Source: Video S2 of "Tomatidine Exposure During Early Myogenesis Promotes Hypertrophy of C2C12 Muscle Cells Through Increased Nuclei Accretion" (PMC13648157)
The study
The authors grow mouse C2C12 muscle cells with or without tomatidine, a small alkaloid from unripe tomatoes, and characterise how the compound affects the cells during proliferation, differentiation and maturation. Myoblasts at about 95% confluence are switched to low-serum differentiation medium (2% horse serum) on day 0, which induces them to form multinucleated myotubes.

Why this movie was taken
It follows live cells over the second half of a 4-day differentiation. These cells have had 10 µM tomatidine since day 0, with the medium refreshed on day 2, just before filming; a companion movie shows cells given only the solvent, DMSO. Single field, brightfield (grey), no fluorescent marker or stain. Filmed in a 24-well plate at 37 °C and 5% CO2 with a 10× long-working-distance objective on an automated imager. One image per hour for about 45 h, from day 2 to day 4 (46 frames). No clock or scale bar is visible in the frames supplied.

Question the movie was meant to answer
How do muscle cells differentiating in tomatidine behave between day 2 and day 4, in shape, movement and contact with their neighbours?

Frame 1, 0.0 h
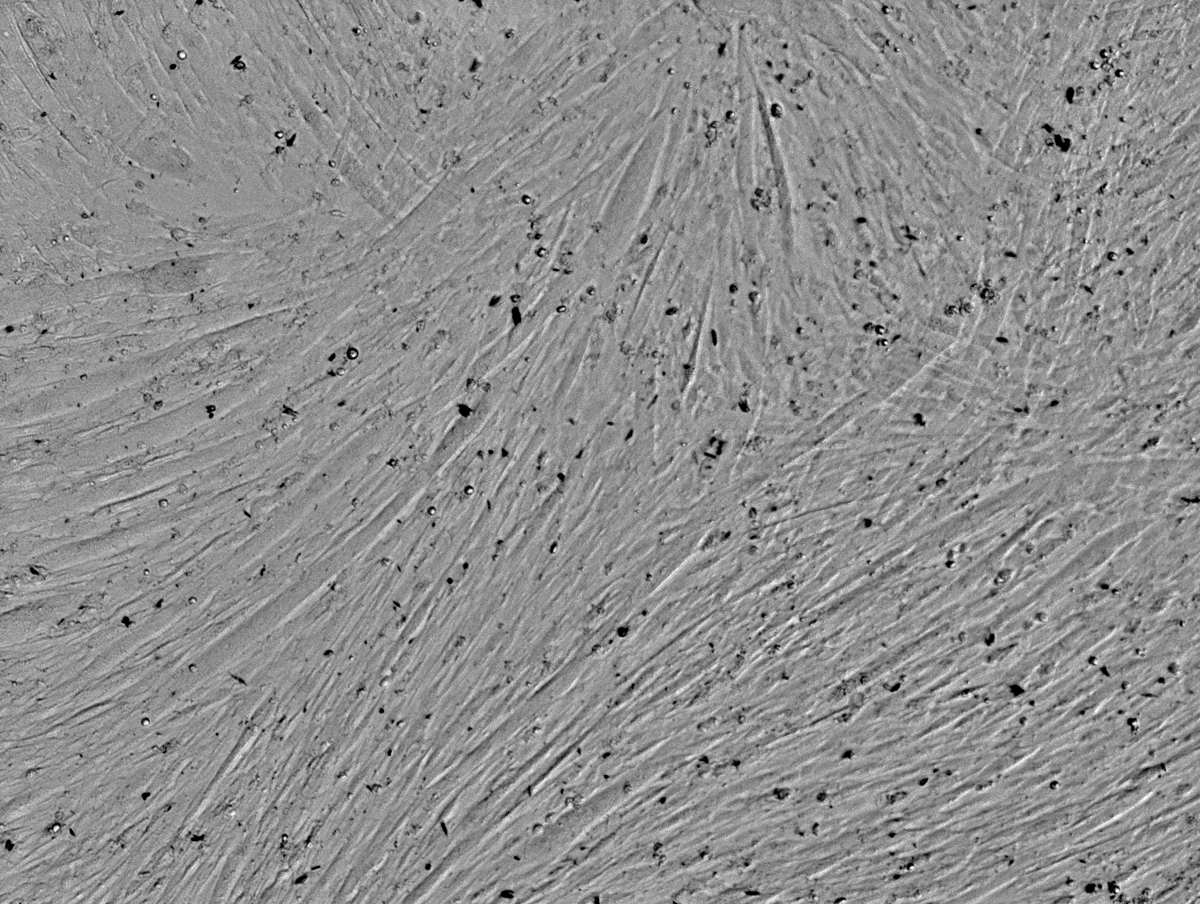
C2C12 myoblasts are committed muscle precursors. When they are crowded and deprived of serum growth factors, they leave the cell cycle, switch on myogenin and then muscle structural genes, elongate, line up with their neighbours and fuse into multinucleated myotubes, which later assemble contractile sarcomeres. Fusion needs sustained membrane contact, so motility and alignment help decide which cells join. Here the cells have already differentiated for two days in tomatidine, and the next two days should show whether they keep moving, fusing, thickening or detaching. The compound's own effect can only be judged against the DMSO movie.

The culture is now a confluent, strongly aligned sheet. Slender cells lie side by side in curving streams that meet at angles, a nematic-like order that packed spindle cells generate through contact guidance. Among them, especially in the left-hand streams, run broader, smooth-surfaced straps many times longer than wide, probably young myotubes, so fusion has likely begun; without a nuclear stain, brightfield cannot confirm it. A flatter, less ordered patch lies beside these streams. Small rounded bodies and dense fragments scattered over the sheet are probably dead cells and debris, common when C2C12 cells lose serum, although some could be compound precipitate.

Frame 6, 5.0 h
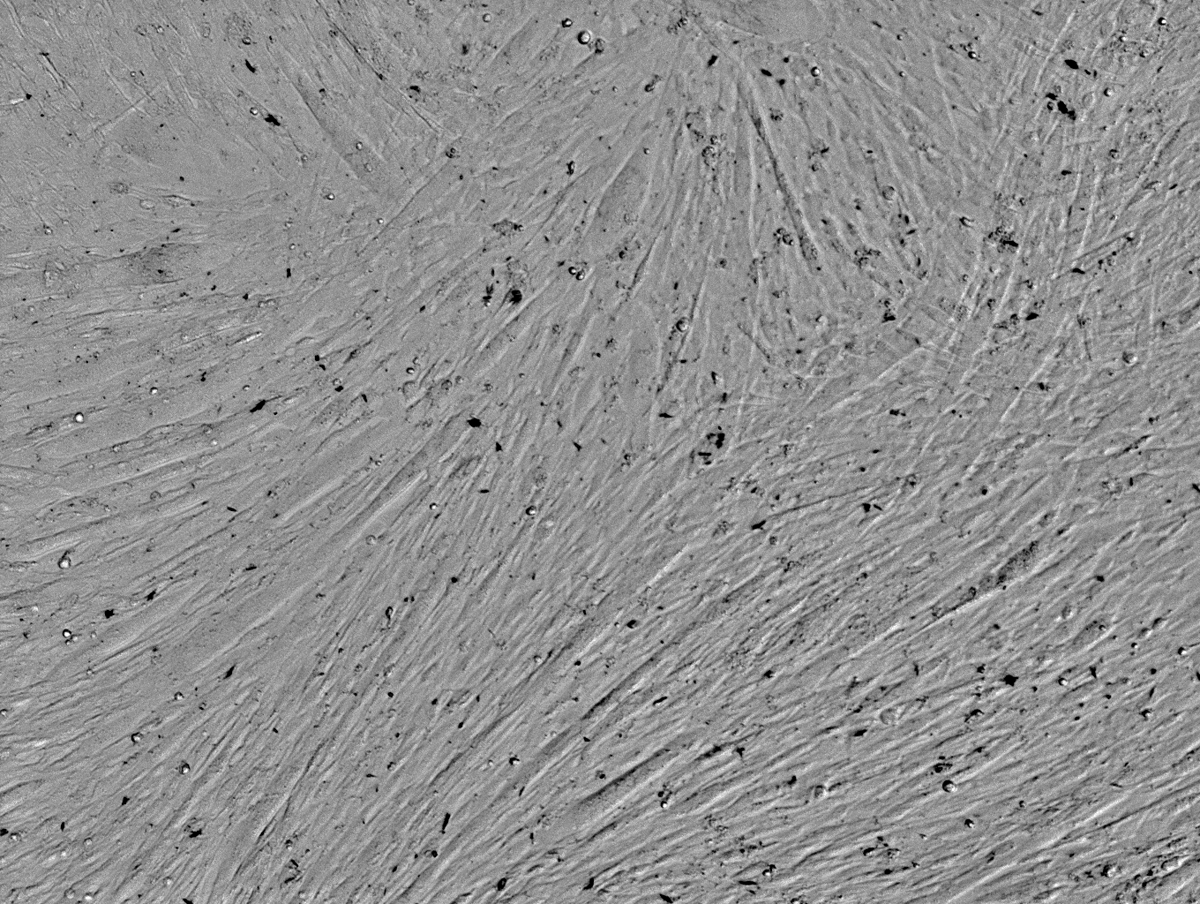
The sheet keeps its stream pattern for five hours while individual cells still travel within it, so the packing guides movement without jamming it. The clearest case is a granular, tapered cell in the right-hand stream. From about 1 h it glides steadily along the stream axis, covering roughly its own length or more by 5 h and trailing a thin tail, as expected if neighbours' flanks act as tracks. Its grain could mean vacuoles or stress, but it is still motile, not rounded up.

The liveliest region is the border where streams meet at angles. There, narrow straps cross, slide and shift direction, probably because cells receive conflicting alignment cues. Such movement brings new partners into contact, but no merger can be identified with confidence. The broad straps on the left largely hold their place, consistent with young myotubes being less motile than mononucleated cells. The sheet stays attached, with no clear wave of detachment or death.

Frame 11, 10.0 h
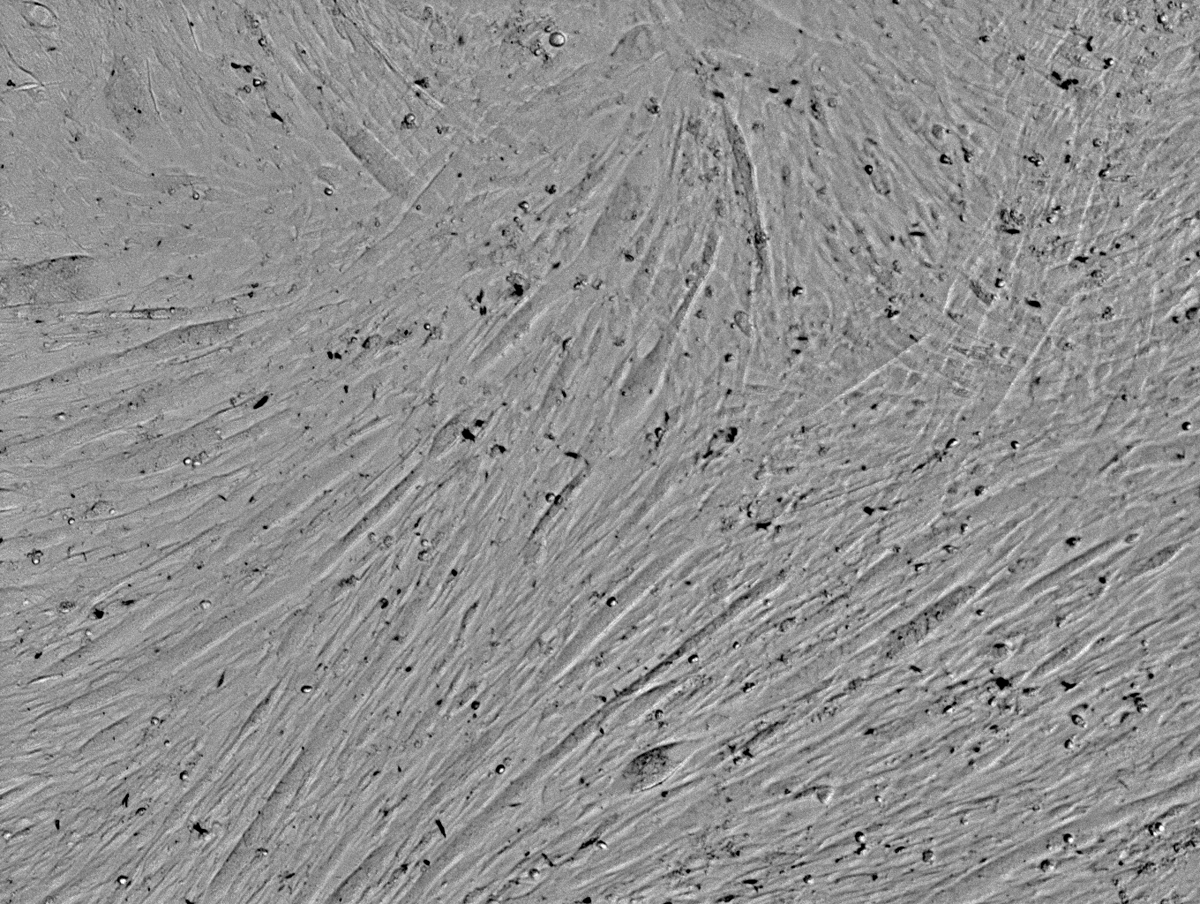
Myotubes are becoming more distinct while the cells around them keep moving. By 10 h more smooth, broad straps stand out, including a tapered one in the left-hand streams and several through the centre and lower left. Probably they are thickening by fusion or growth, although no single fusion can be followed and better contrast at their edges could contribute. In the fan of cells near the top, a long dark strap pivots toward its neighbours' axis, so elongated cells can still reorient.

The granular cell reverses: it slows around 6 to 7 h, then glides back along the same stream, about its own length by 10 h. Neighbours thus set its axis of travel but not its direction.

In the lower centre, a long dark strap shortens from about 7 h and by 9 h is a plump, granular oval. Its end anchorage has probably failed, letting internal tension pull it in; early death is another possibility. The surrounding sheet stays attached, so this looks like a local collapse.

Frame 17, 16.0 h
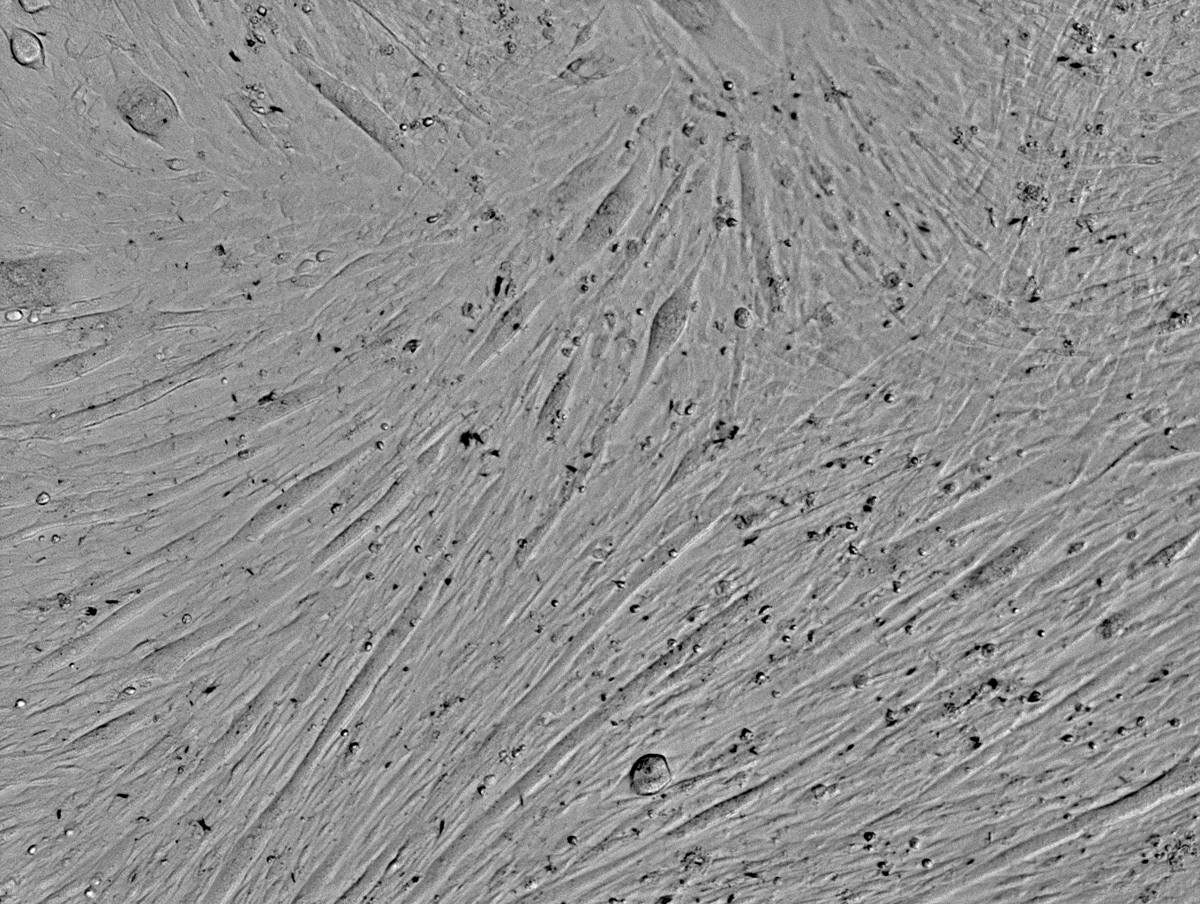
Several elongated cells are now pulling in and thickening, while most of the aligned sheet keeps its shape. In the fan near the top, the long dark strap that pivoted earlier gathers at 11 h into a dense granular body at its outer end, next to a paler strap. By 15 h body and pale strap look like one long strap with a granular end, so the cell may have extended again, though overlap or joining would look the same. Another fan strap is long and dark at 12 to 13 h, then gathers into a swollen, granular spindle with drawn-out tips by 16 h, and a neighbour changes similarly. Actomyosin tension pulling against weakened end adhesions would explain these shapes. Fusion could also thicken them, but none can be confirmed.

The collapsed cell in the lower centre loses its tail and becomes a sharply outlined sphere without leaving the sheet, and a flat granular cell in the less ordered patch also rounds up. Such rounding fits detachment or early death, and without a death marker the two remain unseparated; neither cell visibly divides.

The granular traveller stalls until about 12 to 13 h, then glides away from the collapsed cell, apparently its second reversal. Long straps in the lower left remain extended and stand out more, so putative myotubes persist alongside these local failures.

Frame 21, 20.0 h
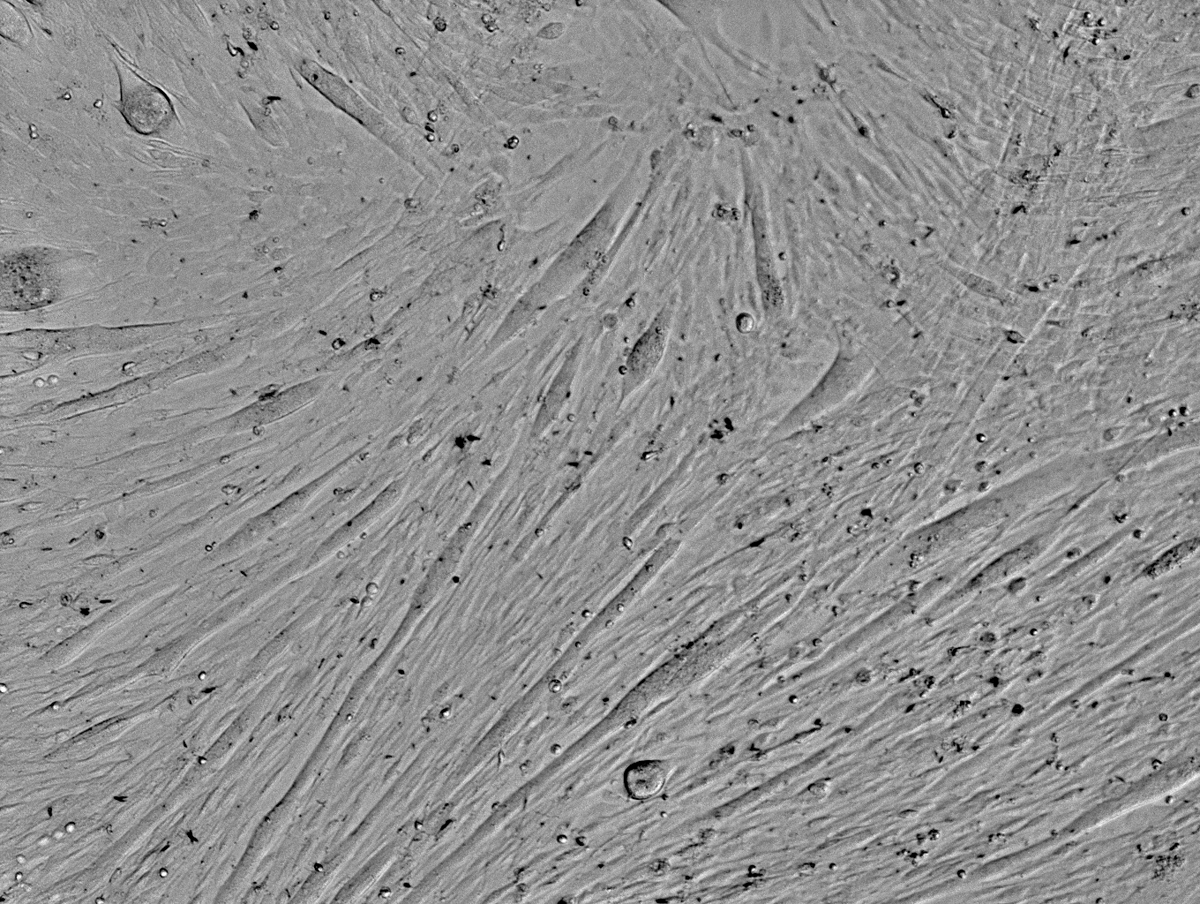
Pulling in now looks reversible for some of these cells. In the fan near the top, one of the two swollen spindles slides outward along the fan's axis and lengthens into a broad strap again by 20 h, which fits renewed end adhesion or protrusion. Its neighbour instead shortens from about 18 h into a compact granular oval. The granular cell in the less ordered patch stays round until 19 h, then draws out a pointed tail by 20 h. My earlier reading of detachment or early death was therefore too strong for that cell, which still has an anchored end. The sphere in the lower centre draws one side into a short point at 17 to 18 h, but is nearly round again at 19 to 20 h, so it tests an attachment without respreading.

Putative myotubes also become bulkier. A strap in the lower centre darkens and thickens, and a very broad smooth one in the right-hand stream gains a sharply edged, granular end, perhaps where organelles or nuclei gather. Continued maturation or contraction could explain both; I see no partner fusing. A tapered cell also emerges at the stream border, probably by thickening from a flatter shape.

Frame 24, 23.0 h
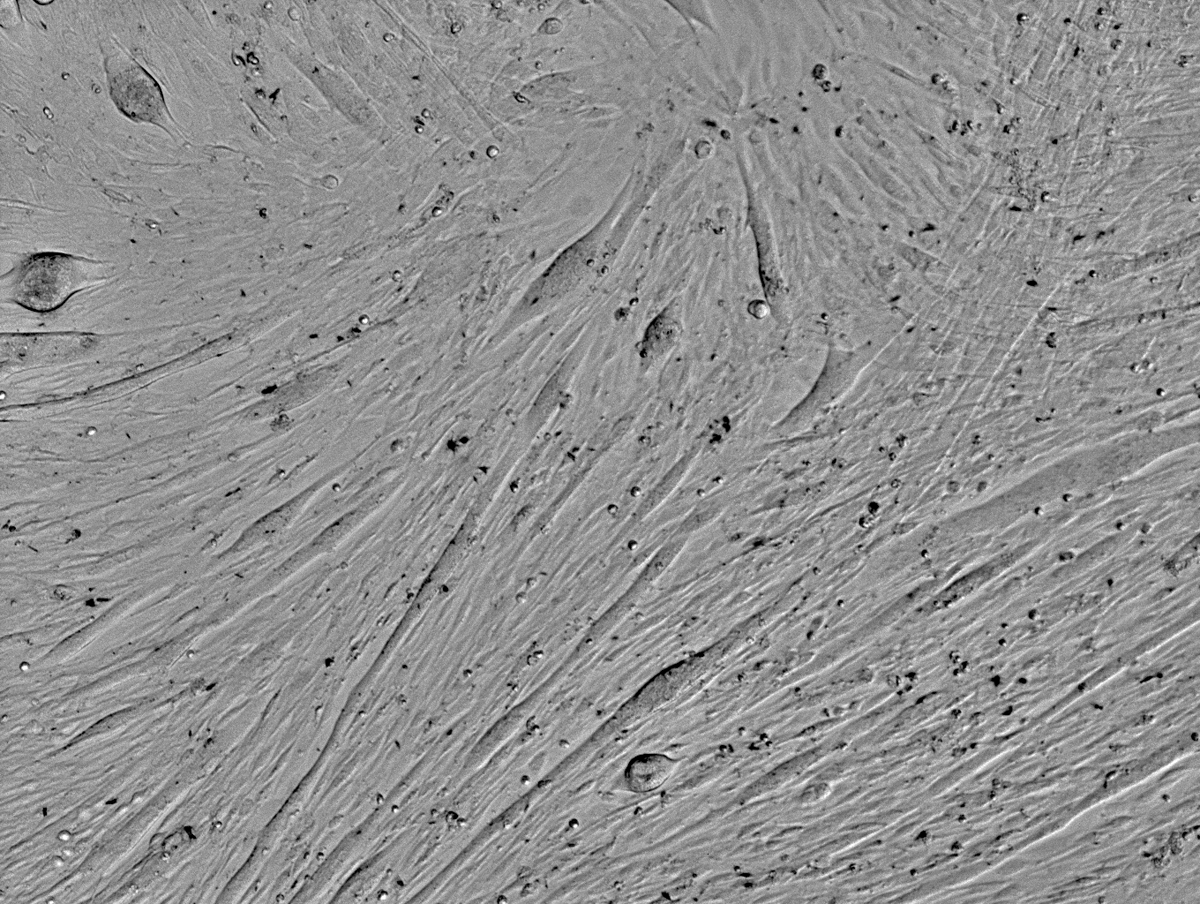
Rounding still looks like a passing state rather than a commitment to detach. The granular cell in the less ordered patch, round with one tail at 20 h, draws out a second and by 22 to 23 h is a spindle anchored at both ends. The lower-centre sphere again pushes a pointed tip to one side, from about 21 h, and this time keeps it to 23 h, so my suspicion of early death there is weakened, although its body remains round. Re-formed adhesions with renewed protrusion would explain both.

The opposite happens in the flat granular cell at the left edge, which gathers into a sharply outlined, swollen body with drawn-out tips between 20 and 22 h. In the fan, the strap that had re-lengthened thickens and darkens again, suggesting fluctuating balance between actomyosin tension and adhesion.

The broad strap's granular end softens and flattens, so it was not a steady step in maturation. The long lower-centre straps stay extended and thick, as putative myotubes should; no fusion is identifiable.

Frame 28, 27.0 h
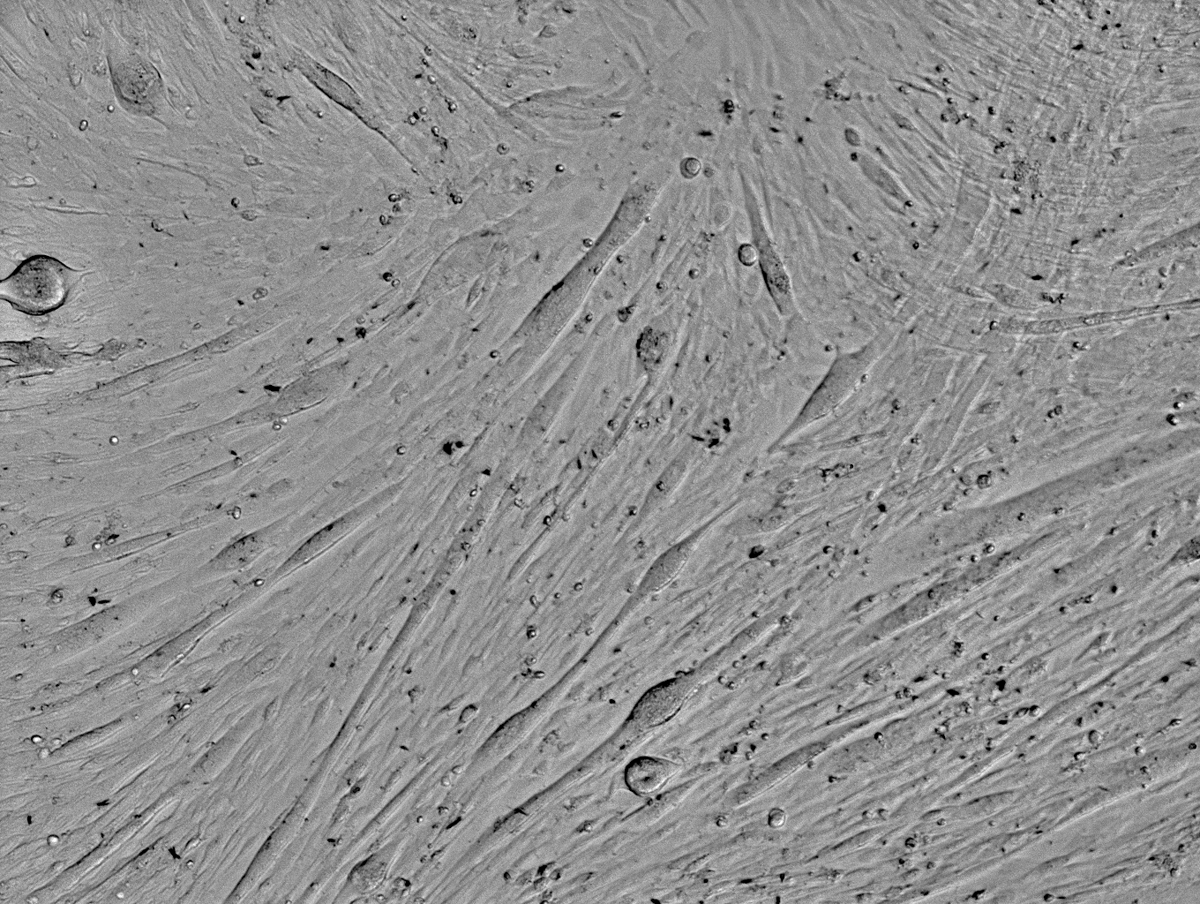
Some putative myotubes are redistributing their contents into local bulges without letting go at their ends. Beside the already swollen lower-centre strap, a long, fairly even strap forms a small thickening by about 25 h, which becomes a distinct spindle-shaped bulge by 27 h, still drawn out into thin processes. The swollen strap also grows more compact and sharply edged. Local actomyosin contraction, or crowding of nuclei and organelles, could explain this; fusion could too, but I see no partner joining. So these straps are less steady than I described at 23 h.

The balance between tension and adhesion still differs from cell to cell. The fan's thick strap lengthens again by 25 h, while its oval neighbour rounds up and a flat cell in the less ordered patch narrows into a dense spindle. At the left edge, the swollen cell becomes more spherical, and the strap below it turns ragged and dark by 26 to 27 h, probably from local detachment or early death. The sheet around them remains attached.

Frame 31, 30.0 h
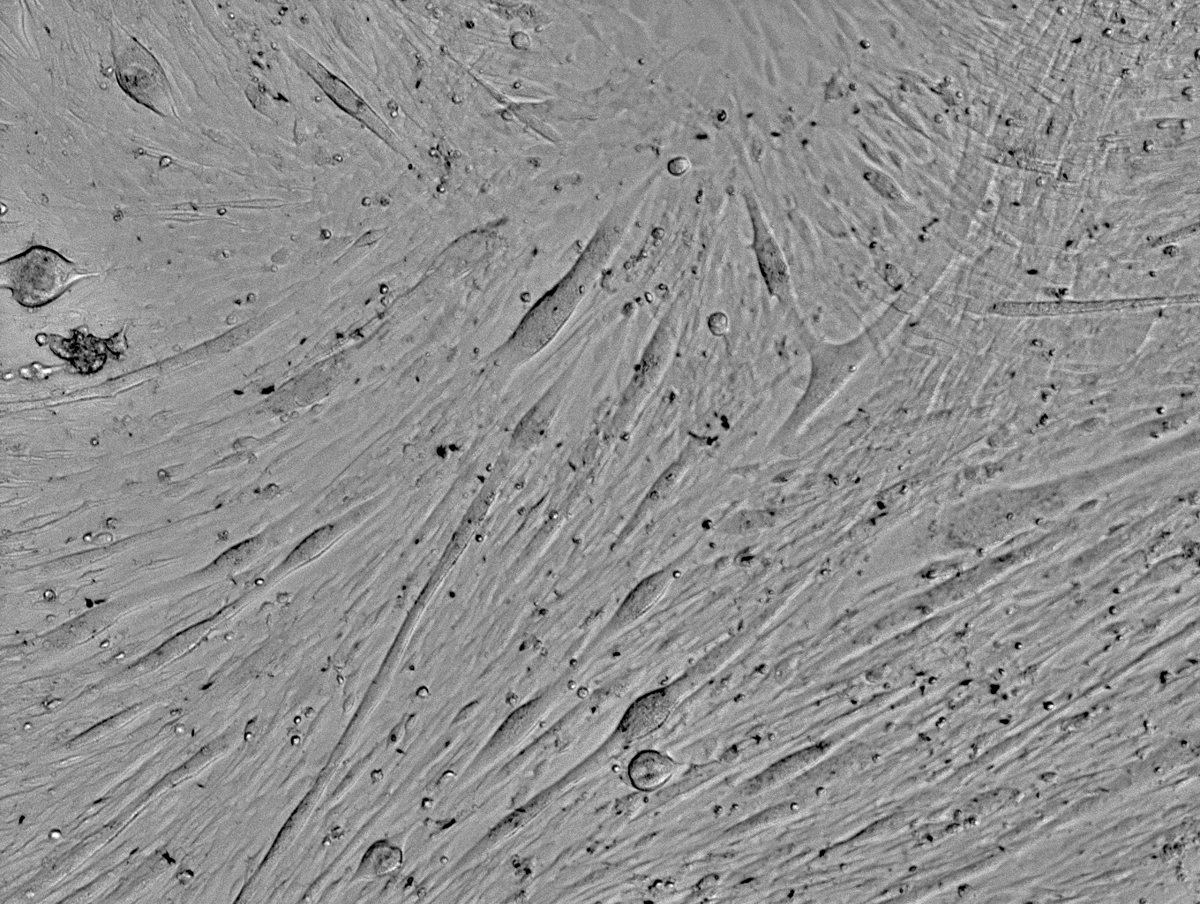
One cell now fails irreversibly, while most contracted cells around it recover. At the left edge, the ragged strap keeps coming apart: its inner end thins to a thread strung with beads, and by 28 to 29 h some beads look separate from the main mass. Within the next hour the mass gathers into a dark, lumpy clump and leaves small vesicle-like bodies along its former path. Fragmentation that precedes the collapse makes death much more likely than simple detachment, although the type is unknown; loss of the last anchorage would let residual tension pull the remains together. Its swollen neighbour stays whole and anchored, and the sheet does not tear.

By contrast, the rounded oval in the fan draws out by 28 h and is a slender spindle by 29 to 30 h, and the round cell in the less ordered patch becomes tapered at both ends. At the stream border, a tapered cell flattens into a three-cornered shape with concave edges, probably spreading between separate adhesions under tension. The lower-centre bulges persist, but one loses its visible long processes, so it may be a separate contracted cell rather than a myotube redistributing its contents.

